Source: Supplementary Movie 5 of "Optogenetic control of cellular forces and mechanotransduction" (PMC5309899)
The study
The authors fuse the catalytic (DHPH) domain of the RhoA activator ARHGEF11 to CRY2-mCherry (optoGEF-RhoA). Under blue light CRY2 binds its partner CIBN, which is anchored either at the plasma membrane or at mitochondria; the binding is reversible in the dark. They test what moving the activator does to cell mechanics and signalling.

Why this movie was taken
It follows the actin cytoskeleton while the activator is recruited. MDCK cells (canine kidney epithelial line) co-express optoGEF-RhoA, plasma-membrane CIBN-GFP-CAAX and lifeact-iRFP. Only the iRFP signal is shown, in greyscale: it reports F-actin, imaged by spinning disk confocal near the basal side of the cells. Single panel. Stated routine: 3 min imaging, 11 min imaging with one blue pulse every 45 s, then 20 min imaging only. A blue point marks when blue light is on. The printed clock runs from 0.75 to 37.50 min over 50 frames (about 45 s apart), slightly longer than the stated routine. Scale bar 10 µm.

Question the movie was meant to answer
Does the amount or arrangement of F-actin change when the activator is recruited to the plasma membrane, and what happens once the blue light stops?

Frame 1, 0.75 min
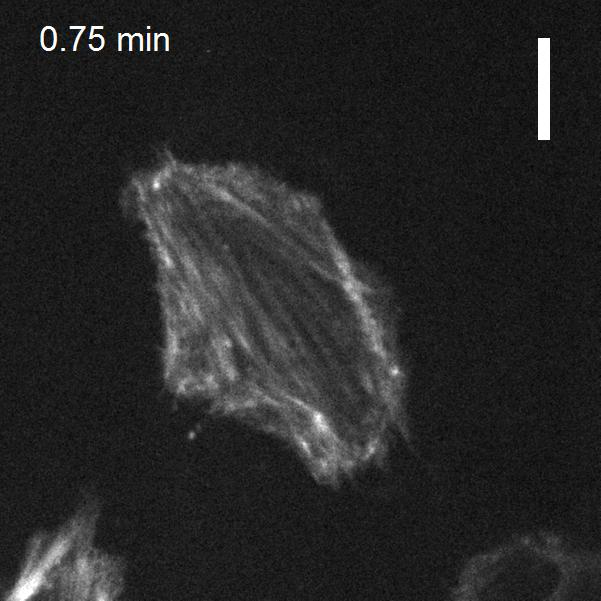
This spread, apparently isolated MDCK cell is holding a resting balance between actomyosin tension and adhesion to the substrate, before any activator is deliberately recruited. Lifeact reports its F-actin near the basal side: long, roughly parallel stress fibres run along the cell's long axis, thicker bundles line the margins, and the brightest actin gathers at corners and along the lower edge, where bundles probably end at adhesions. Fine spikes at the border could be filopodia or retraction fibres. Parts of two other cells enter the field, one with a much brighter bundle.

In cells generally, RhoA-GTP drives formins to polymerise actin and ROCK to raise myosin II activity, which bundles filaments and puts them under tension; GAPs switch RhoA off again. Here, blue light should make CRY2 bind CIBN at the membrane, bringing the ARHGEF11 DHPH domain to its substrate RhoA, with release in the dark. The experiment asks whether that relocation alone builds or rearranges F-actin, and whether the change reverses.

No blue point is shown, so this is the baseline. The existing fibres imply some RhoA activity already, perhaps including leak from the cytosolic optoGEF. Lifeact shows neither RhoA activity, myosin nor force directly.

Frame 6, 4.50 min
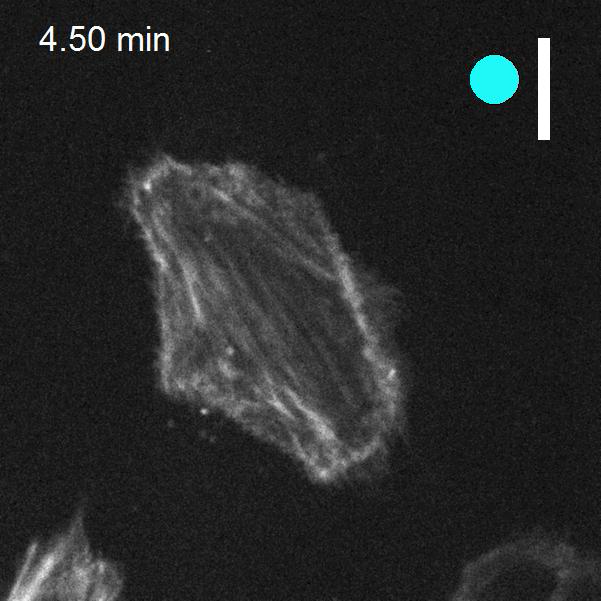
The cell spends nearly all of this interval remodelling its actin without deliberate activation, and the light phase only begins at its end: the blue point first appears at 4.50 min. F-actin turns over locally with no clear net gain. The fine spike at the lower right tip is lost early, the bright patch near that tip spreads into slender streaks, and the concave lower margin fills out slightly. A bundle near the left margin sharpens from about 3 min, before the light, so it cannot be credited to recruited optoGEF. The main fibres keep their orientation, and the thin actin-poor fringe outside the right margin fluctuates without lasting advance.

Basal polymerisation, disassembly and myosin-driven bundling probably account for this. CRY2 binds CIBN within seconds in other work, but building actin downstream of RhoA usually takes longer, so one frame cannot show a response. Any later effect must exceed this spontaneous drift.

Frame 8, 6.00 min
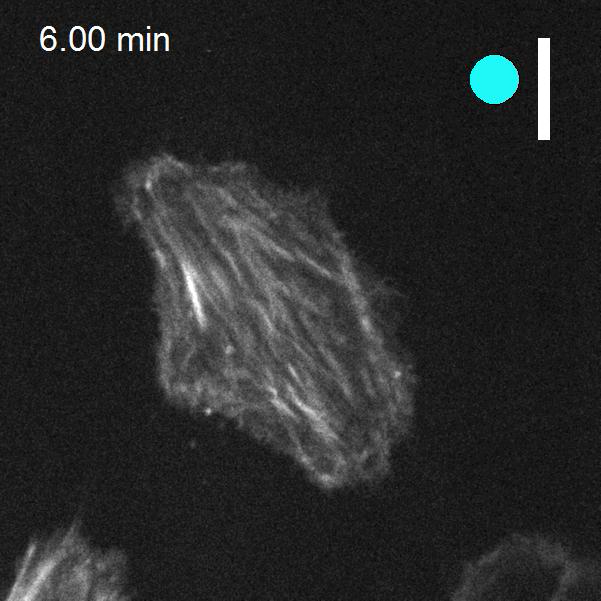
Within 90 s of the first blue-light frame, the cell builds up stress fibres across its basal side, the first change clearly larger than the earlier drift. Most of it comes in the first 45 s. By 6.00 min central F-actin has risen by about a third, many distinct fibres cross the formerly dim centre, mostly along the existing long axis, and the bundle near the left margin, already sharpening before light, thickens and brightens strongly. The margins fade and the right band breaks up, but they lose only about a third of what the centre gains. F-actin in this plane therefore rises by about 12%, and redistribution cannot supply most of it.

Recruited optoGEF is probably loading RhoA with GTP, with formins adding filaments and ROCK-activated myosin bundling them. In fibroblasts, local RhoA activation added actin without making new stress fibres [PMC5477492]; here, too, some faint fibres may simply be reinforced. The light itself is an unlikely cause, since a cell whose activator is sent to mitochondria shows no such rise under the same routine. A slight focal shift could contribute, although compact actin spots stay about equally sharp.

The cell spreads slightly, but the lower left neighbour's pointed corner pulls back by almost 2 µm as its bundles dim. If that cell also carries the activator, this could be contraction against weaker adhesion.

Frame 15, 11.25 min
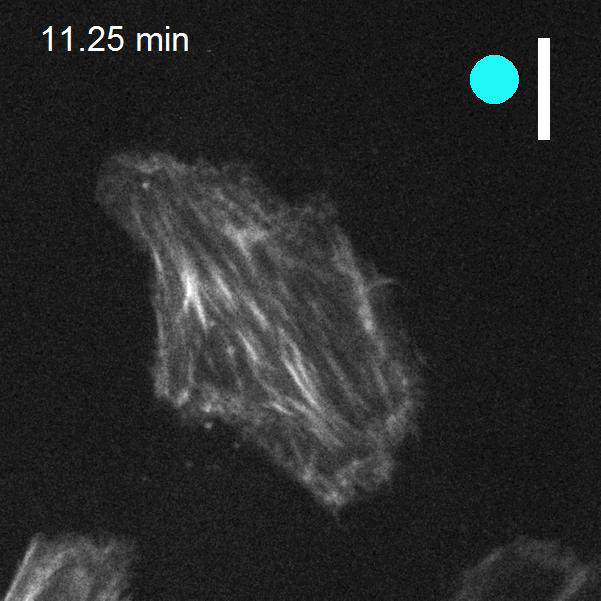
With blue pulses still keeping the activator at the membrane, the cell moves from rapidly gaining fibres to slowly consolidating them. The many fine central fibres resolve into fewer, thicker bundles separated by dimmer cytoplasm, clearest from 9.75 min, while summed F-actin in this plane stays level, so the cell is rearranging filaments rather than adding more. The left bundle persists but forks at its inner end and dims by about 10%, and a compact F-actin patch gathers beneath the upper margin while an oblique fibre running to the right margin fades. The right marginal band partly strengthens again by about 9 to 10 min. Sustained RhoA signalling probably lets myosin II pull neighbouring filaments together and crosslinkers hold them.

The cell spreads instead of shrinking, its area growing by about 8%. Its upper left corner advances by about 2 µm as a dim, fibre-poor lobe and its lower tip by a similar amount, while the upper margin indents by up to 1.5 µm. Adhesions probably hold the bundles under near-isometric tension: in other MDCK clusters of this study, recruiting the same activator to the membrane raised traction with little change in outline. The lobe could be Rac/Arp2/3-driven or simply spontaneous. The lower left neighbour's corner keeps retracting, by another 1.5 µm.

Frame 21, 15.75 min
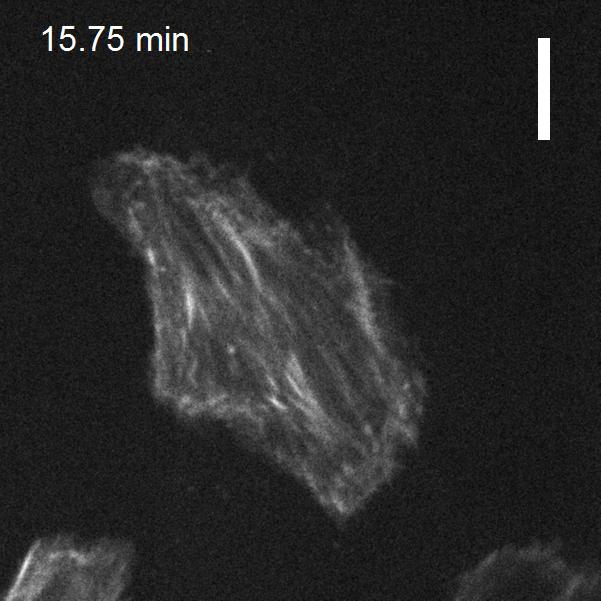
The cell starts losing its strongest stress fibres while the activator is still being recruited, so this decline cannot be a dark reversal. The forked left bundle loses about 40% of its contrast between 11.25 and 14.25 min and shrinks to a short streak, which then holds. The long central bundles fade too, leaving shorter segments near the lower margin. Remodelling continues as well: the compact F-actin patch beneath the upper margin disperses, and by 14.25 to 15.00 min a straight bundle aligned with the long axis stands out nearby.

Central F-actin falls by about 10% while the margins keep theirs, so bleaching cannot explain the loss. Adaptation could, through RhoA GAPs, optoGEF exhaustion or tension-driven fibre disassembly; a slow focal shift could add to it. Such a decline is not universal: in fibroblasts, actin and myosin accumulated during 15 min of local RhoA activation [PMC5477492].

The cell stays spread, but its upper margin draws in locally by up to about 3 µm and the lower tip becomes more pointed, perhaps from contractility where adhesion is weak.

The blue point is absent for the first time at 15.75 min. In other MDCK cells of this study the activator took roughly 5 min to leave the membrane after a pulse, so this frame is effectively the start of recovery.

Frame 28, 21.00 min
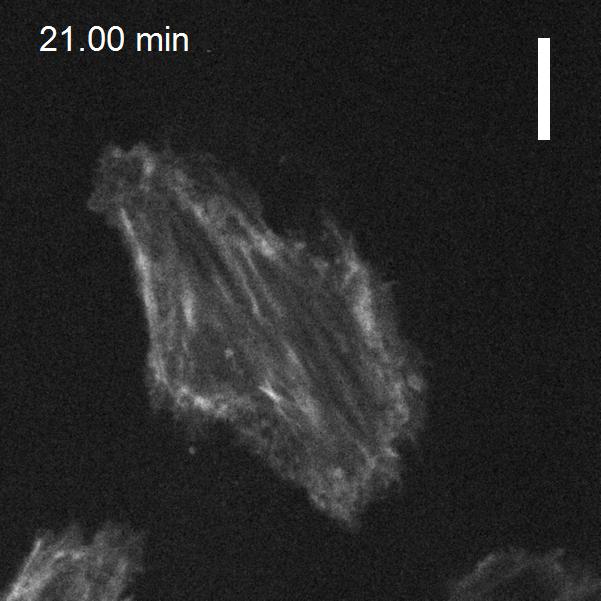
In the dark, the cell goes on losing stress fibres from its centre while F-actin gathers at its margins. The straight bundle along the long axis fades and resolves into thinner strands by about 18.75 min, and the left bundle's remnant dims further. Over the same minutes a continuous bundle forms along the left margin, and the lower left and right margins strengthen. Central F-actin falls by about 11% and marginal F-actin rises by about 8%, so bleaching alone is an insufficient explanation, although focal drift could still contribute.

As CRY2 releases CIBN, RhoA-GTP and myosin activity probably fall, letting central bundles relax and disassemble. Because the loss runs at about the same pace as in the last minutes of light, the dark may only be extending it. Some short fibres near the lower margin persist and even sharpen around 19 to 20 min, so reversal is incomplete.

The cell's edges become more ragged, with actin-rich fringes at the upper left lobe and a blunter lower tip, and the indentation in the upper margin deepens by up to another 2 µm. The lower left neighbour advances by roughly 1.5 µm as its bright bundle dims. Lower contractility may be favouring Rac/Arp2/3-driven protrusion, but the continued indentation shows that the edges do not all respond alike, and this movie does not report Rac.

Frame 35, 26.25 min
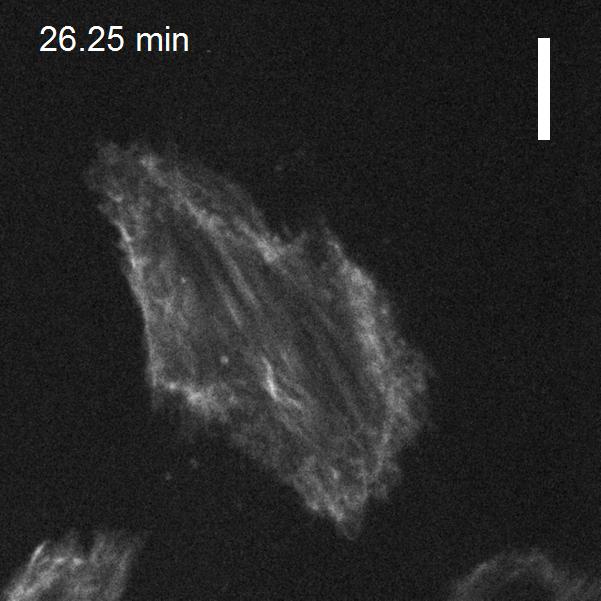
The cell shifts further from thick, straight bundles toward a looser basal network, but its summed F-actin no longer falls, so it is now rearranging filaments rather than losing more. The left bundle's remnant shrinks to a short streak by about 23 min and is gone by 26.25 min. The left marginal bundle that formed earlier in the dark thins and becomes rougher, growing short side spikes, so that reinforcement was transient. The right marginal actin spreads into a broader, more diffuse band.

Disassembly is selective: a few long central fibres persist, even standing out more clearly around 25 min. The short fibre near the lower margin brightens and bends into a kinked, branched structure from about 24.75 min. A taut bundle should stay straight, so it may be slack as myosin activity falls, or pulled sideways by fibres joining it.

The lower tip extends by about 1 µm, while the lower left neighbour's edge draws back slightly. Most of the activator has probably left the membrane by now, so RhoA output may already be near its basal level, with adhesions protecting some fibres; ordinary turnover could explain much of this.

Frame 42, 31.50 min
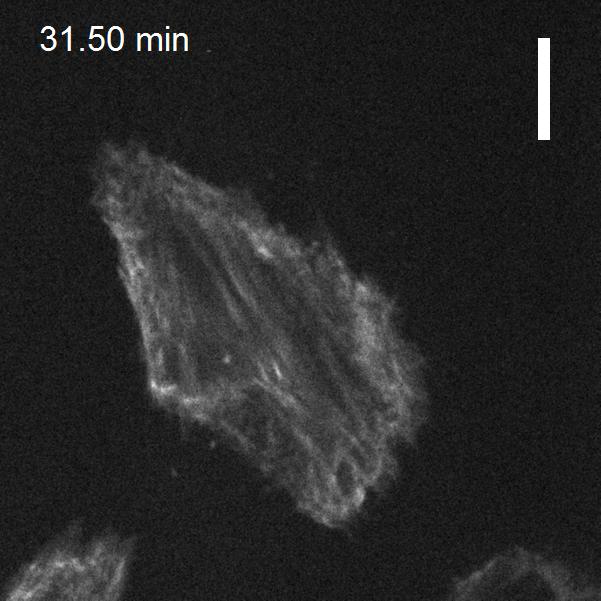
About 16 min after the light stopped, the cell is still remodelling its basal F-actin, but it looks more like steady turnover than continued collapse, since the summed F-actin is unchanged. The kinked fibre near the lower margin loses its bright bend and, by about 29 min, resolves into short, roughly parallel strands, probably as the bundle splits or is partly severed. The long central fibres persist, with modestly lower contrast. Fine new fibres appear just inside the left margin from about 29 to 30 min and, from about 30 min, between the short strands and the lower tip. New assembly without recruited activator suggests that basal RhoA signalling still supports bundling.

The indentation in the upper margin, deepened under light, smooths out as dim actin fills it by less than 1 µm and the projecting edge beside it withdraws by about as much, so only part of this is protrusion. The lower tip draws back by almost 1 µm, rounds off and gains small actin loops, so its earlier extension was transient. The lower left neighbour loses an actin-rich shoulder but pushes out a faint spike by about 1 µm. These mixed edge movements could be spontaneous, and RhoA's share in them cannot be read from lifeact.

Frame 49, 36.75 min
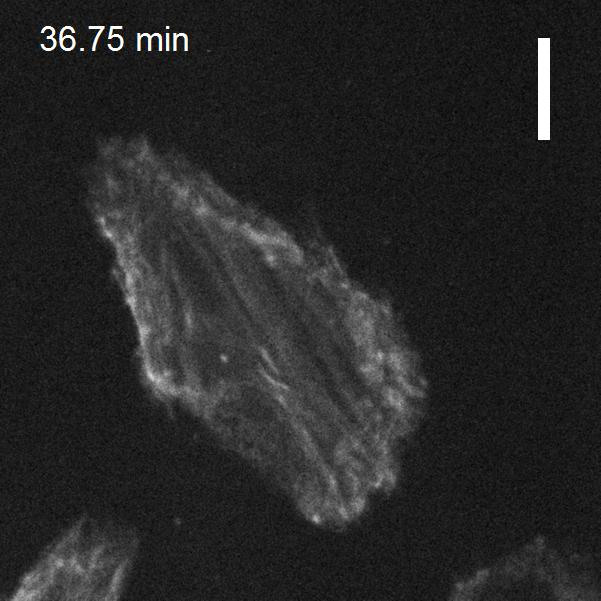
The cell keeps turning over its basal F-actin about 21 min after the light stopped, with fewer strong stress fibres in its centre and more actin at its edges. The long central fibres lose about a third of their contrast over this interval while the margins keep their signal, so bleaching does not explain it, though small focal changes could contribute. Assembly continues alongside: the short strands near the lower margin reorganise, and the fine fibre running from them to the lower tip strengthens into a long, straight bundle, sharpest at about 35 min. A neighbouring strand turns wavy by 36 min, which probably means it carries little tension. A streak inside the left margin brightens around 35 to 36 min, then fades.

Actin also condenses into an arc beneath the upper margin. The sharp lower left corner rounds off without any clear outward bulge, and the left edge above it advances by about 0.5 µm, consistent with weaker pull on the edge bundles, although spontaneous remodelling could do the same. Residual RhoA activity probably sustains the local assembly. The cell has lost its light-induced bundles without returning to its original architecture.

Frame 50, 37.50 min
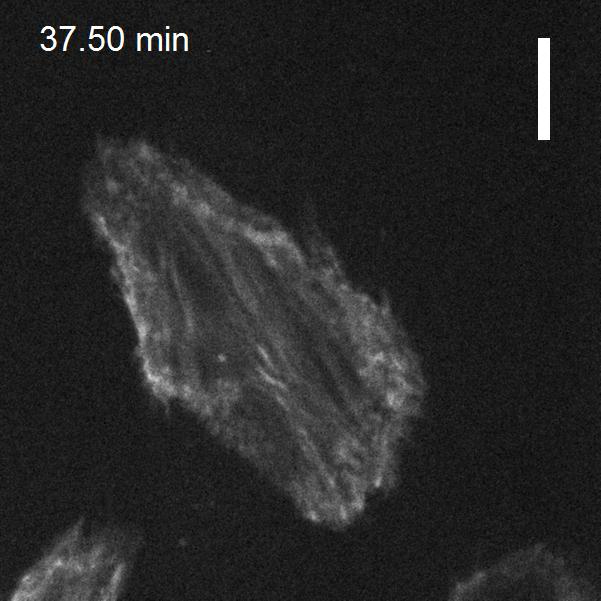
The cell changes little in this last 45 s, and its basal F-actin still turns over locally about 22 min after the light stopped. The long central fibres look slightly clearer again, a change no larger than the usual variation between frames. Just inside the lower right margin a short, straight bundle stands out, ending in a bright spot that could be an adhesion. The streak inside the left margin evens out into a thin, continuous fibre, while the short wavy strands near the centre persist.

Overall, recruiting the activator was followed within 90 s by a burst of stress-fibre assembly that raised F-actin in this plane by about 12%, then began to decline under light and was back near the starting level by about 21 min. In the dark the strongest bundles were lost, but the cell kept a remodelled, more marginal actin network spread over about a fifth more area. This fits transient RhoA-driven bundling followed by a return to basal signalling. The opposite response of a cell whose activator was sent to mitochondria argues that the activator's location matters, not the light alone, but one cell cannot separate dark reversal from adaptation or spontaneous drift.

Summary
In this MDCK cell, stress fibres reflect a balance between RhoA-driven assembly and tension (through formins, ROCK and myosin II, known from other work) and continual disassembly. Lifeact shows only the F-actin outcome. Before light (0.75 to 3.75 min), the cell turned over its basal fibres locally with no clear net gain. Blue light was on from 4.50 min to about 15 min. By 5.25 to 6.00 min, stress fibres filled the dim centre along the existing long axis, a bundle near the left margin brightened strongly and F-actin in this plane rose by about 12%. Until 11.25 min that amount held while fine fibres consolidated into fewer, thicker bundles and the cell spread. From about 12 min, the strongest bundles faded despite continuing pulses, probably through adaptation; the margins kept their signal, so bleaching is not the reason. In the dark, central loss continued at a similar pace while F-actin gathered at the margins, and the total levelled off near its starting value by about 21 min. Some strands later kinked or became wavy, yet new thin fibres still formed. At 37.50 min the cell remained spread, with a remodelled architecture.

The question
The movie answers this partly. Both arrangement and amount change in this plane: comparing 4.50 with 6.00 min, central F-actin rises by about a third, the margins lose only about a third of that gain, and the left bundle becomes much brighter. Total cellular F-actin is not established, because one basal plane is sensitive to focus, although compact spots stay about equally sharp. After light stops, the frames at 21.00, 31.50 and 37.50 min show that the amount returns but the starting pattern does not. Because the decline began under light, dark reversal cannot be separated from adaptation. The left bundle also began sharpening before light, and this cell has no dark or CIBN-free control. The companion movie, with the activator sent to mitochondria under the same light routine, shows the opposite: basal F-actin falls by more than a quarter under light and recovers in the dark. The activator's location, rather than light alone, therefore probably sets the direction.

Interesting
First, the strongest bundles decline during stimulation, from about 12 min, whereas in fibroblasts actin and myosin accumulated during 15 min of local RhoA activation [PMC5477492]. RhoA GAPs or tension-driven disassembly might limit the response. I am confident of the fading and unsure of the cause. A RhoA-GTP biosensor, z-stacks and imaging of optoGEF at the membrane would test it.

Second, the cell extends rather than shrinks: between 0.75 and 21.00 min its upper left lobe advances by about 3 µm, its lower tip by about 4 µm and its area grows by about 18%, while its upper margin indents by several micrometres. Most of the spreading comes under light but it begins before. The lower left neighbour instead pulls its pointed corner back by almost 2 µm within 90 s of light. Firm adhesion could permit near-isometric tension where weak adhesion gives way. The cell with mitochondrial recruitment also spreads under light, so spreading is not specific to activator at the membrane. I am confident of the movements, not of their cause. Traction force microscopy, unlit cells and Arp2/3 inhibition would help.

Third, strands near the lower margin kink from about 24.75 min and turn wavy around 36 min, while other fibres stay straight. This could mean locally lost tension or detached ends; confidence is low to moderate. Laser cutting with myosin and paxillin imaging would distinguish slack fibres from ones pulled sideways.

